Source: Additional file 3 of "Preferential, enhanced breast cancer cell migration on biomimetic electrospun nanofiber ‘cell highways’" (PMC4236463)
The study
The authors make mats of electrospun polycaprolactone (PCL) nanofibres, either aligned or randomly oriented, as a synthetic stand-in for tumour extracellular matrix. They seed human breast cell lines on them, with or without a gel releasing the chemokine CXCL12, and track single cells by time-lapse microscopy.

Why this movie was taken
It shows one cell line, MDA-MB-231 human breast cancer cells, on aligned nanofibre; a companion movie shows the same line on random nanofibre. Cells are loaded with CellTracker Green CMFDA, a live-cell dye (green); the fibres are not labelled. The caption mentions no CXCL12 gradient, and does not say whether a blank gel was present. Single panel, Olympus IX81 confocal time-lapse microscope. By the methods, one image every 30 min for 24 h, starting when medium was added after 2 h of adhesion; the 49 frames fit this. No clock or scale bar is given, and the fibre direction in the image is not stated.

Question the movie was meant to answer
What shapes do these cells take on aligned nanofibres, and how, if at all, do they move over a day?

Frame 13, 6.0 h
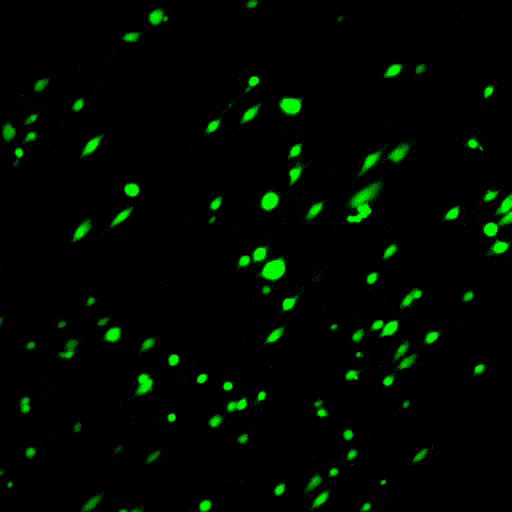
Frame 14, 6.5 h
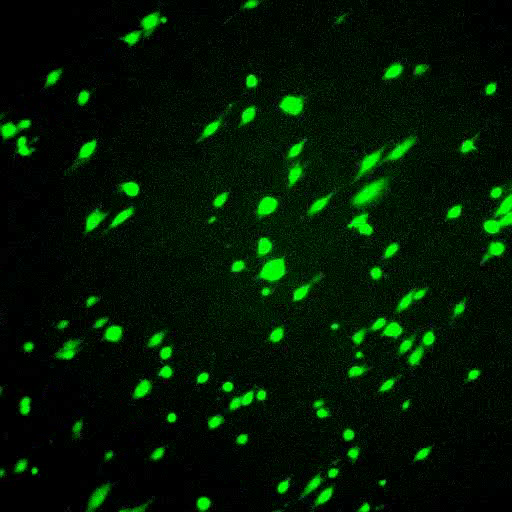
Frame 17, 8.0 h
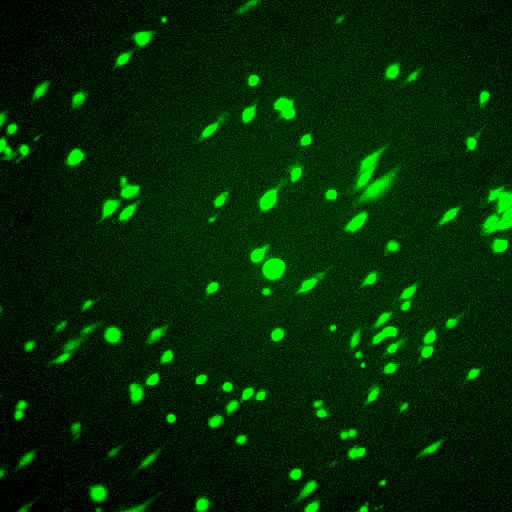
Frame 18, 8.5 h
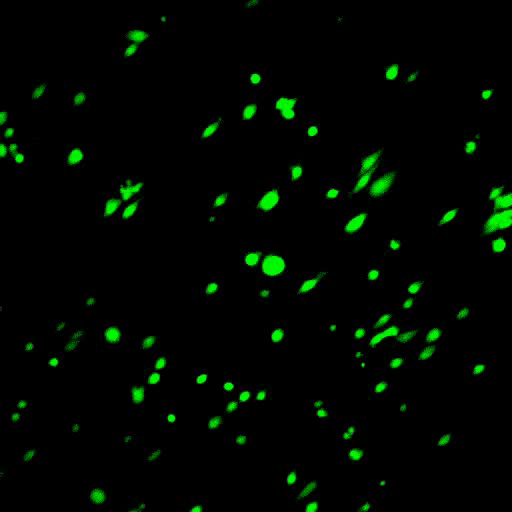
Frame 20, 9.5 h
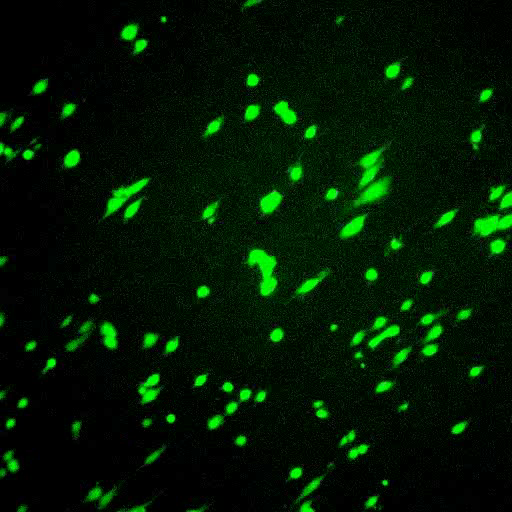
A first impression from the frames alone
The bridged spindles are probably sisters that stay together on one line for about 20 h. Seen: the angular cell rounds by 3.5 h and is two touching balls at 4.0 h. Its two spindle daughters can be followed frame to frame: axial at 6.0 h, side by side at 7.5 h, stacked nearly end to end from 8.0 h. They touch or nearly touch again at 11.0-12.0 h and 14.0 h, show a thin link from 17.0 h, overlap lengthwise at 23.0 h and part by 23.5 h. The earlier notes treated the bridge as a meeting of two unrelated cells. Known: MDA-MB-231 cells usually disperse as single cells. Inference: the sisters may keep a membrane tether or a late midbody remnant, may inherit the same fibre track and adhesion trail, or may rebuild a nanotube-like link at each contact. Persistent sister pairing would break the assumption that tracked cells are independent, which matters for single-cell migration statistics.

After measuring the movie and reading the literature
Two sister cancer cells later share a thread
In one traced pair of breast cancer cells born from one division, the sisters stayed near each other for about 20 hours, as most neighbours do here, and from about 6.5 hours after division lined up along the common cell axis with an unusually bright, still unidentified thin link seen between them at times until about 22 hours.

What could not be tested comes first: fibres are unlabelled, the dye fills the cytoplasm and frames are 30 min apart, so the nature of the link is unknown. Everything below is one sister pair.

The first reader's lineage is right. The angular cell right of centre rounds at 3.5 h, becomes two touching balls at 4.0 h, and both daughters can be followed to about 22 h. The bridge did not join two unrelated cells.

That the pair was held together from birth is not supported. The daughters move apart across the common cell axis (16.4 px lateral, 2.8 px axial at 4.5 h), drift 34 px apart by 6.5 h, then slide past each other and reverse order. They share one line only from 11 h, and then stay within about 5 px of it to 22 h while their centres range from 25 to 61 px apart. Birth onto one shared track fits poorly; a tether from division is unlikely, though one too thin to resolve is not excluded.

Staying close is ordinary here. Of neighbour pairs starting 10-20 px apart, 24 of 26 are within 60 px twelve hours later; the sisters, at 57 px, are farther apart than most. Their steps along the axis are uncorrelated (r=0.10, n=34). Long-lasting collinearity is seen in 4 of 35 reference pairs. Of four other divisions read by eye, one opened quickly and three stayed close.

What stands out is the link. Above its own flanks it exceeds 30 grey levels in 8 of 13 usable frames, against 0 of 117 collinear control pair-frames from 34 places. Several measurements go the other way. In 6 of 13 frames it is no brighter than an outer tail of one of the cells; at 13-13.5 h it is near the control range; in dark frames at 15-16.5 h it is almost absent; and its brightness follows display gain. Frames of one pair are not independent, and cell length was not matched. So a bridge of dye is likely, but its continuity is not shown. Overlapping protrusions (about 55%) or a membrane tube drawn out after contact (about 25%) both fit. A small round cell joins the lower sister from about 14 h, and identities after 22 h are uncertain.

In the passages and figures examined, the source paper measures only distances and velocities. The nearest opened paper is a nanotube review; sister correlations in fate are known. What remains is one well-traced case, with no evidence that it biased the paper's statistics.

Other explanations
(a) A contact-made nanotube-like membrane link, drawn out after touching at 11-12.5 h: about 25%. For: brightness above controls (8 of 13 frames against 0 of 117). Against: weak at 13-13.5 h just after contact, near-absent in dark frames at 15-16.5 h, 6 of 13 frames not above both tails; 30 min sampling, cytoplasmic dye, no proof of continuity.
(b) A late midbody or cytokinetic tether from birth: about 5%. For: true sisters. Against: they part to 34 px, slide past each other and reverse order with no resolved thread then; a sub-resolution tether is not excluded.
(c) An inherited common fibre track: about 5%. Against: 10-16 px apart across the axis for the first hours. Fibres are not visible, so not directly testable.
(d) Two unrelated cells meeting: under 3%; the lineage is continuous.
(e) Display artefact as sole cause: about 5%. Gain affects when the thread is seen, but flank-subtracted controls from the same range of frames lack it.

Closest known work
Nearest opened: PMC13237313 (by keyword), review of tunnelling nanotubes. It describes two formation modes, protrusion and 'cell dislodgement', and says tubes must be told apart from filopodia and cytokinetic bridges. Same: thin links between cells. Differs: general review; no sisters on fibres in the passages read. What is left as new: one lineage-traced sister pair on aligned fibre with a late link of unknown nature.
PMC6039982 (opened by keyword): A549 pedigrees; sisters correlate in fate. Same: sisters are not independent. Differs: fate, not position or bridges.
PMC5702049 (abstract opening only): in intestinal organoids 70% of sisters remain neighbours. Same: sister proximity. Differs: epithelium.
PMC4100022 (abstract opening only): spatial clustering in spreading populations. Differs: population scale.
PMC5161303 (abstract opening only): collisions on lines end in reversing, sticking or passing. Differs: a model, no lineage.
PMC5809563 (abstract opening only): glioblastoma migration on nanofibres; no sister pairs in the text shown.

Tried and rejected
Identity swap with the large faint neighbour at 7.5 h: rejected, it stays larger and separate. Drift: rejected. Sister cohesion stronger than neighbours: not supported. Coupled motion: not supported. Automatic division detector: it recovered the known division (frame 9, 377,174), but many other hits are merges or splits of neighbours, so sister statistics were not pooled. Of 4 other divisions read by eye in this movie, 1 (75,312) opened within about 2 h and 3 stayed close: (165,361) 16-23 px over 2 h, (248,118) 10-15 px over 4 h, (108,335) touching or close. Their links were not measured. First link-control run failed from an indexing error; redone.

